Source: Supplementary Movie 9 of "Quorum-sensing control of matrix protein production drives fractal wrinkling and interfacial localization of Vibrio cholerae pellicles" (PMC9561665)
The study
The authors grow Vibrio cholerae pellicles, bacterial communities at a liquid-liquid interface, and use mutants and inducible genes to test how matrix proteins and quorum-sensing regulators affect pellicle shape.

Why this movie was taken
It is a test of putting one small regulatory RNA back. The strain is luxO D61E (a LuxO phospho-mimetic, locked in the low-cell-density quorum-sensing state), lacks the regulator HapR and the small RNAs Qrr1-4, and carries qrr2 on an arabinose-inducible plasmid, here induced with 0.01% arabinose. Single panel, top view by camera of the interface between LB medium and a mineral oil overlay, in a well at room temperature (20–21 °C). There is no fluorescent marker; the image shows light from the surface. The printed clock (hours:minutes, apparently growth time) runs from 39:45 to 76:30 h over 50 frames, about 45 min apart if evenly spaced; some frames may repeat. Scale bar 4 mm.

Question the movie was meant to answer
What surface forms does the pellicle take over time when qrr2 is supplied at this inducer level, and at what sizes?

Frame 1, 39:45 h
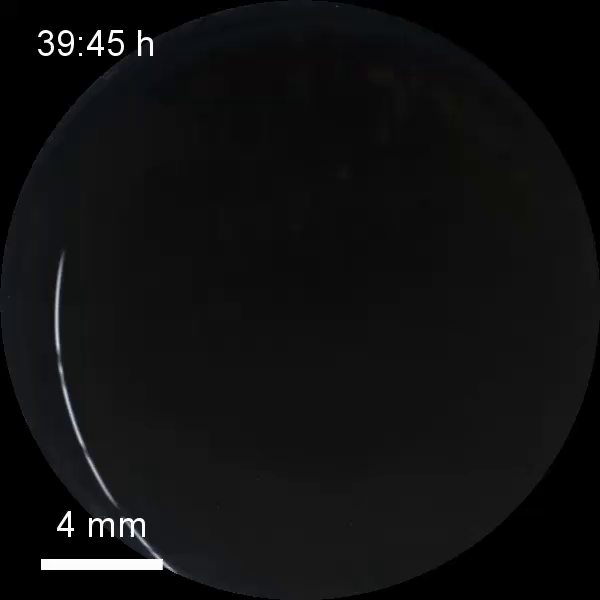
Vibrio cholerae cells that collect at the boundary between LB and mineral oil can build a pellicle, a sheet of cells bound by Vibrio polysaccharide (VPS) and the matrix proteins RbmA, RbmC and Bap1. As cells divide and secrete matrix, the sheet tries to expand but the well wall confines it. In other pellicles, the resulting compression makes the sheet buckle into wrinkles, so surface relief reports on growth, stiffness and matrix content.

Normally, phosphorylated LuxO drives Qrr1-4 transcription at low cell density, and these small RNAs promote AphA production and block production of HapR, a repressor of matrix genes. Here LuxO D61E would signal constantly, but its Qrr targets and HapR are absent. Arabinose therefore supplies Qrr2 alone, and any resulting change in form must run through routes other than HapR. Comparison with uninduced cells, not shown here, would be needed to assign that form to Qrr2.

At 39:45 h the interface, about 20 mm across, is smooth and dark, with no wrinkle, ridge or patch scattering light; the lone bright arc is probably a reflection near the wall. The cells may already form a thin, flat film below its buckling threshold, or they may still be mostly in the liquid. Without a marker, this view cannot separate the two.

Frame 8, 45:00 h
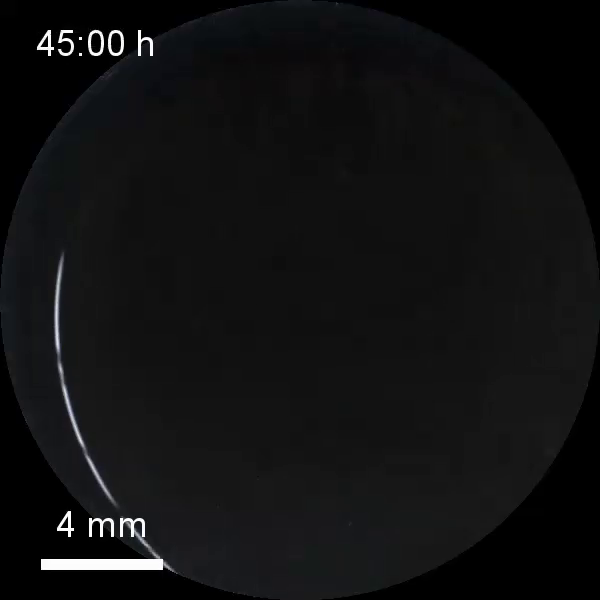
The community shows no visible change of form between 39:45 and 45:00 h: no wrinkle, ridge or light-scattering patch appears anywhere across the interface. Any film the cells have built therefore still lies flat at this resolution. Either growth has not yet compressed it enough to buckle, or too little matrix links the cells for them to behave as an elastic sheet. In the first case, cells at 20–21 °C are probably still adding mass and VPS-based matrix, and stress is building up unseen. Five more hours without relief do not decide between these, and they do not show that Qrr2 is inactive, because its level and the matrix output are not reported here.

The bright arc by the wall drops out at 44:15 h and returns unchanged at 45:00 h, which supports reading it as reflected light rather than a pellicle edge.

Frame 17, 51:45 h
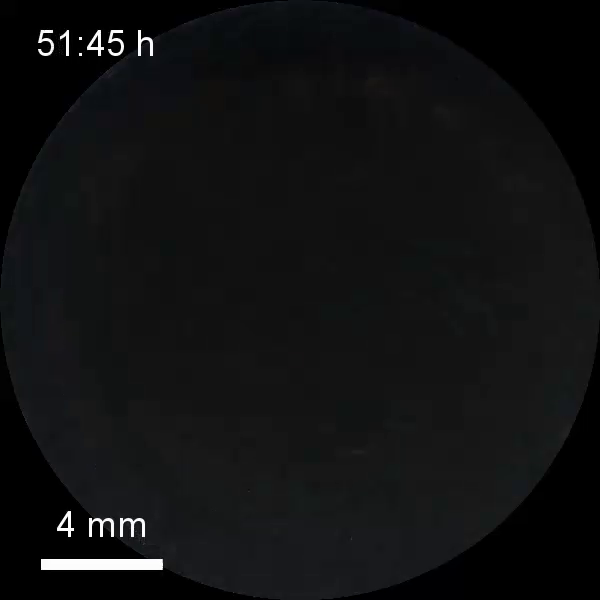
The interface community is starting to roughen away from the wall, although the signs are weak and no wrinkle pattern can be measured yet. At 51:00 h a faint patch of texture appears off-centre, about halfway or more to the wall on the side away from the bright arc, and it is still there at 51:45 h, when a separate streak about 0.5 mm long also shows nearer the wall. The arc is lit at 51:00 h and missing at 51:45 h, so changed lighting alone is an unlikely cause. The texture is probably the first local buckling of a film whose growth is confined, which would require enough matrix between the cells for the film to resist compression. Most of the interface still looks flat.

Separately, from about 48:00 h a few faint patches, each up to roughly 1 mm across, scatter light along one stretch 2.0–2.5 mm inside the wall. They are strongest at 48:45–49:30 h and the brightest has faded by 51:45 h. They lie at nearly the arc's radius, so they may mark the curved meniscus, where a slightly tilted or thickening film would catch light first. A changed reflection would explain their fading equally well, so they are weak evidence for cell or matrix build-up.

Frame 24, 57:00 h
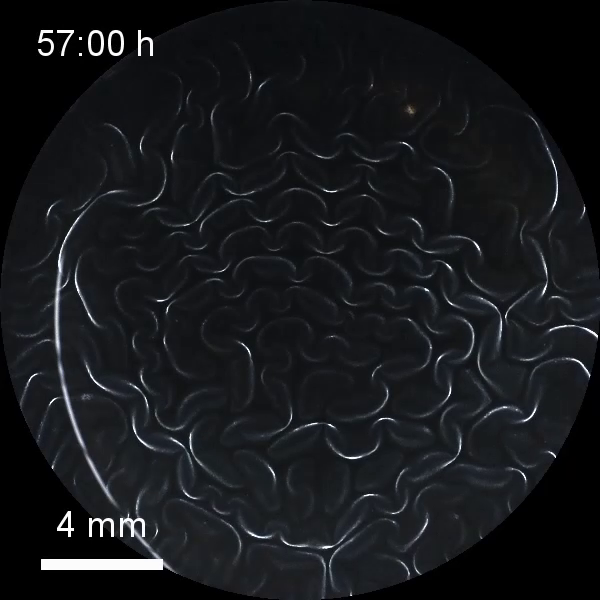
The film has crossed its buckling threshold and is now clearly an elastic pellicle, so its cells must be linked by load-bearing matrix. The off-centre texture and streak seen at 51:45 h persist as ridges at 52:30 h, whether or not the arc is lit, which confirms them as the first buckles. Wrinkling does not start at the patches near the wall; that sector is among the last to fold.

By 54:00 h ridges already cover most of the interface, but the central few millimetres still show little relief. At first the rows are only gently curved and roughly concentric. By 55:30–57:00 h they undulate strongly and the centre fills with curled ridges, while the first ridges sharpen almost in place. In other V. cholerae pellicles, straight primary wrinkles quickly give way to curved ridges running across them [PMC8157956], and this pellicle probably makes the same step as compression builds in a second direction. Interior rows lie about 1.1 mm apart, with undulations near 2 mm. Many ridges near the wall run inward, probably relieving circumferential compression. Film stiffness, interfacial tension and gravity likely set this spacing. Without an uninduced control, Qrr2's contribution remains unassigned.

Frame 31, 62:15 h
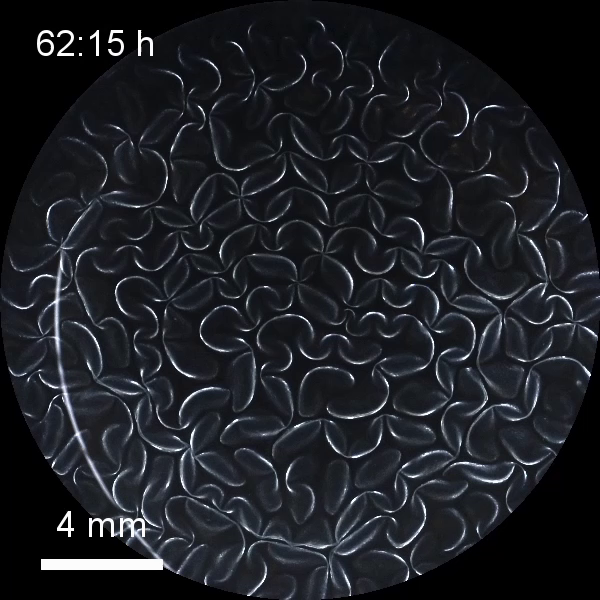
The pellicle is turning its wavy ridges into closed, petal-shaped folds, probably because cells and matrix keep adding area that the walled-in sheet can only take up out of plane. Faint second flanks brighten opposite existing ridges, especially from 59:15 to 60:45 h, until many folds show as ovals roughly 1–1.7 mm long and 0.5–0.9 mm wide. Several petals, often four or more, converge on pinched points that stay fixed to 62:15 h. In compressed elastic sheets, such points concentrate bending and stretching, and here they probably form where folds of different orientation meet.

The main ridges barely move, so the film deepens its early pattern rather than replacing it. Folds also fill the formerly sparse sector near the wall, consistent with later buckling there. No clear finer wrinkling appears within the petals. Because many bright lines now prove to be petal flanks, the earlier 1.1–1.3 mm row spacing may not be a true fold wavelength.

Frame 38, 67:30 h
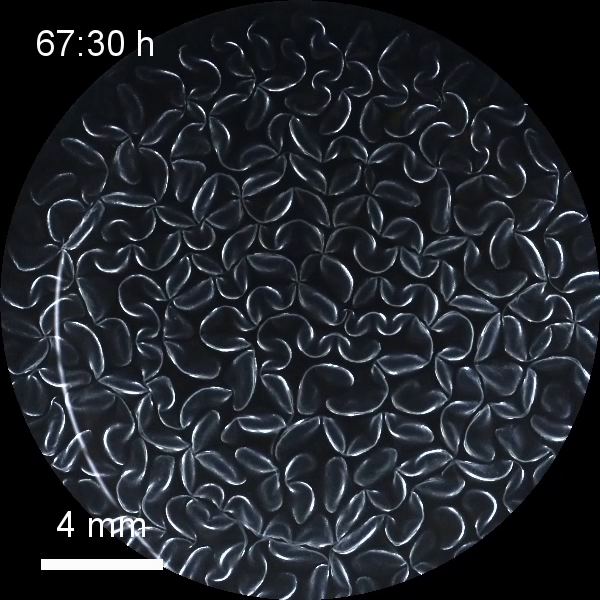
The pellicle keeps taking up excess area, now by closing open folds, drawing some petals narrower and creasing at least one fold that was already there. Its junctions and main ridges hold their places to within about 0.1 mm through 67:30 h, so the sheet behaves as a connected solid rather than flowing to erase its early pattern. Facing flanks brighten gradually, and more folds become closed ovals, mostly about 1–1.8 mm long. Several of them already narrow by about 0.1 mm from 64:30 to 67:30 h, as one flank advances toward the other, which suggests that continued compression is steepening the fold walls.

The clearest new buckling is in a faint lens-shaped fold, about 1.5 mm long, near the wall beside the end of the bright arc. A small crease appears inside it at 63:00 h, grows into a V-shaped notch by 63:45–64:30 h and divides the fold into lobes roughly 0.6–0.9 mm across that are still sharpening at 67:30 h. Continued cell and matrix accumulation probably drives this, with compression exceeding what the single fold can absorb; redistribution of stress from neighbouring folds is an alternative. The smaller lobes are local, so the sheet as a whole has not switched to a finer wavelength.

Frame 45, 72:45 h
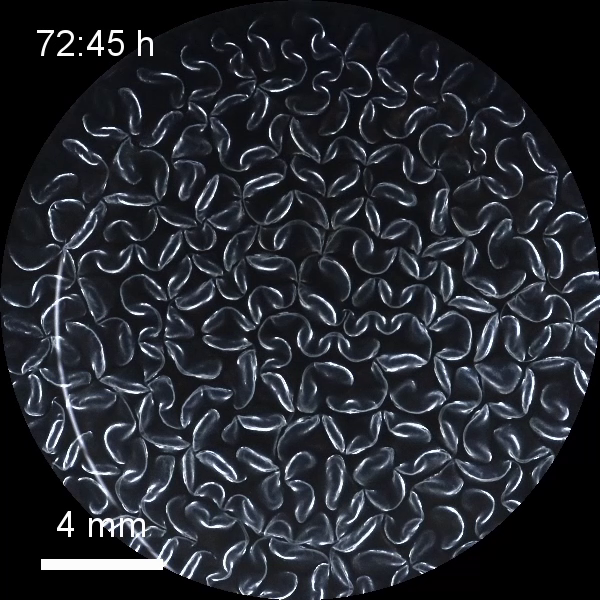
The pellicle now takes up added area mainly by drawing existing folds tighter, and some long folds begin to bend in on themselves. Pinched junctions stay almost fixed through 72:45 h, while several isolated petals narrow from about 0.6–0.85 mm to 0.5–0.65 mm across but stay 1–1.5 mm long. In most, one flank advances while the opposite one stays put, so flatter film opens between folds, as expected if cells and matrix push the walls of each fold steeper. Steeper walls can also shift where light is scattered, so fold height remains unmeasured.

Strongly curved folds resolve into separate petals: in the interior a broad arc gains a second flank along each limb, and an L-shaped fold pinches at its bend. From about 70:30 h the long fold beside that L, roughly 4 mm from the centre, bows inward along one flank. Open or dim folds near the wall sharpen into slender petals, so the edge is catching up with the interior.

Also from about 70:30 h, some flanks look ragged and streaked, and fine creases appear at a few junctions, notably near the centre. These may be secondary wrinkling where bending concentrates, or local matrix roughness. Primary spacing has not visibly changed.

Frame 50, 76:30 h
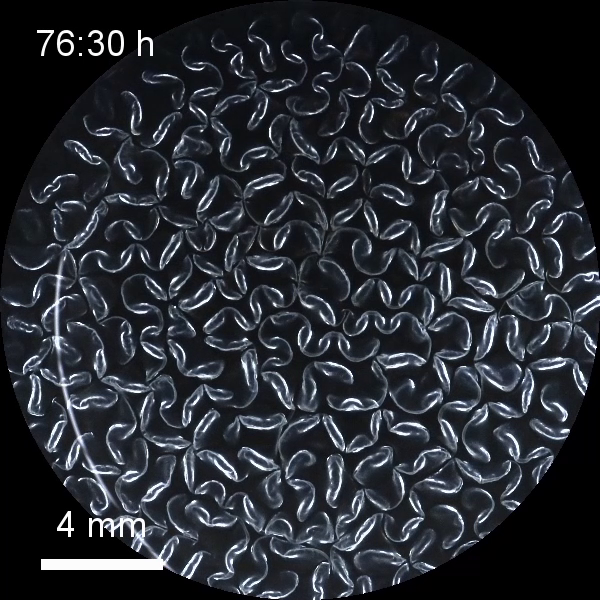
The pellicle now seems to be buckling a second time, on the walls of its existing folds. The ragged flanks noted at 72:45 h spread gradually to many petals by 76:30 h: smooth edges become scalloped or break into short bright segments roughly 0.2–0.4 mm long. The long fold that had begun to bow inward keeps its kink in place while the kink deepens and brightens, and fine creases fan out from more junctions. Because these undulations persist and sharpen over successive frames, secondary wrinkling is now more likely than matrix roughness alone. Cells and matrix probably keep adding area to walls that can no longer lengthen between fixed junctions, so the walls crumple. In other V. cholerae pellicles, finer wrinkles likewise form along earlier ridges as the film matures [PMC8157956].

Primary folds still hold their places. Many narrow slightly, and dim folds near the wall sharpen into slender petals. At this inducer level, the movie ends with petals and curved folds mostly 1–1.8 mm long and about 0.4–0.7 mm wide, separated by flatter film. This form arises without HapR, but Qrr2's share still needs the uninduced comparison.

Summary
*V. cholerae* cells at the LB–oil boundary make a film bound by polysaccharide and matrix proteins. When growth adds area inside a fixed wall, such a film can become compressed and buckle, so its relief reports growth, stiffness and matrix together. Here the interface stays smooth from 39:45 h to about 51:00 h, when faint off-centre texture marks the first buckles. By 54:00 h ridges cover most of the interface, so cells must be linked by load-bearing matrix; the centre fills and the rows grow wavy by 57:00 h. From 57:00 to 62:15 h ridges gain second flanks and become petals meeting at pinched junctions. These junctions then hardly move, as expected of a connected solid rather than a flowing layer. From about 64:30 h to 76:30 h many petals narrow and flatter film widens between them. Meanwhile some folds are divided by new creases or pinch at their bends, and from about 70:30 h flanks become kinked and scalloped, probably by secondary wrinkling as cells and matrix still accumulate. Growth and matrix output were not measured.

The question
The movie answers the descriptive question clearly for this well. With 0.01% arabinose, the pellicle passes from a smooth interface (39:45 to about 51:00 h) to wavy ridges about 1.1 mm apart (54:00–57:00 h), then closed petals about 1–1.8 mm long and 0.5–0.9 mm wide (62:15–67:30 h). It ends with narrower, ragged petals and curved folds, mostly 1–1.8 mm by 0.4–0.7 mm, with edge detail of 0.2–0.4 mm (76:30 h). Sizes are approximate because flank brightness depends on slope, and fold height is unseen.

Qrr2's effect is answered only partly. In the companion movie of the same mutant without *qrr2*, relief begins near 30 h as fine rings roughly 0.5–0.7 mm apart, long straight folds follow, and the surface is densely crumpled by 57 h. In the companion *luxO* D61E Δ*hapR* strain, which keeps its own Qrrs, wrinkles begin near 40 h and end as rounded petals still largely smooth-walled at 84:30 h. The present pellicle, with its late onset and lasting petals, looks closer to the Qrr-containing form, although its walls do crumple. This fits Qrr2 acting without HapR, but these are single wells under different lighting, and the mutant lacks the plasmid, so uninduced and other-dose wells are still needed.

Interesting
First, buckling spreads across most of the interface within about 3 h after at least 11 h of apparent flatness. This could reflect slow stress build-up to a threshold, or late matrix stiffening; I am confident of the timing, not the cause. Interfacial rheology and a VPS or *rbmA* reporter through 45–55 h would separate them.

Second, junctions persist from about 62 h while folds narrow, often by one flank advancing on the other, and flatter film widens between them. Deformation may localise in early folds, leaving a lasting mechanical memory. Persistence is clear; localisation is moderately sure. Tracer beads and height maps could measure local strain, and cutting a junction would test whether it carries stress.

Third, flanks become scalloped from about 70:30 to 76:30 h. Secondary buckling is likely, and finer wrinkles on earlier ridges are known in other *V. cholerae* pellicles [PMC8157956], but local matrix thickening or cell loss could look similar. Cross-sectional imaging with matrix staining, and *rbmA*, *rbmC* or *bap1* deletions in this strain, would distinguish these and show which protein sets the finer scale.

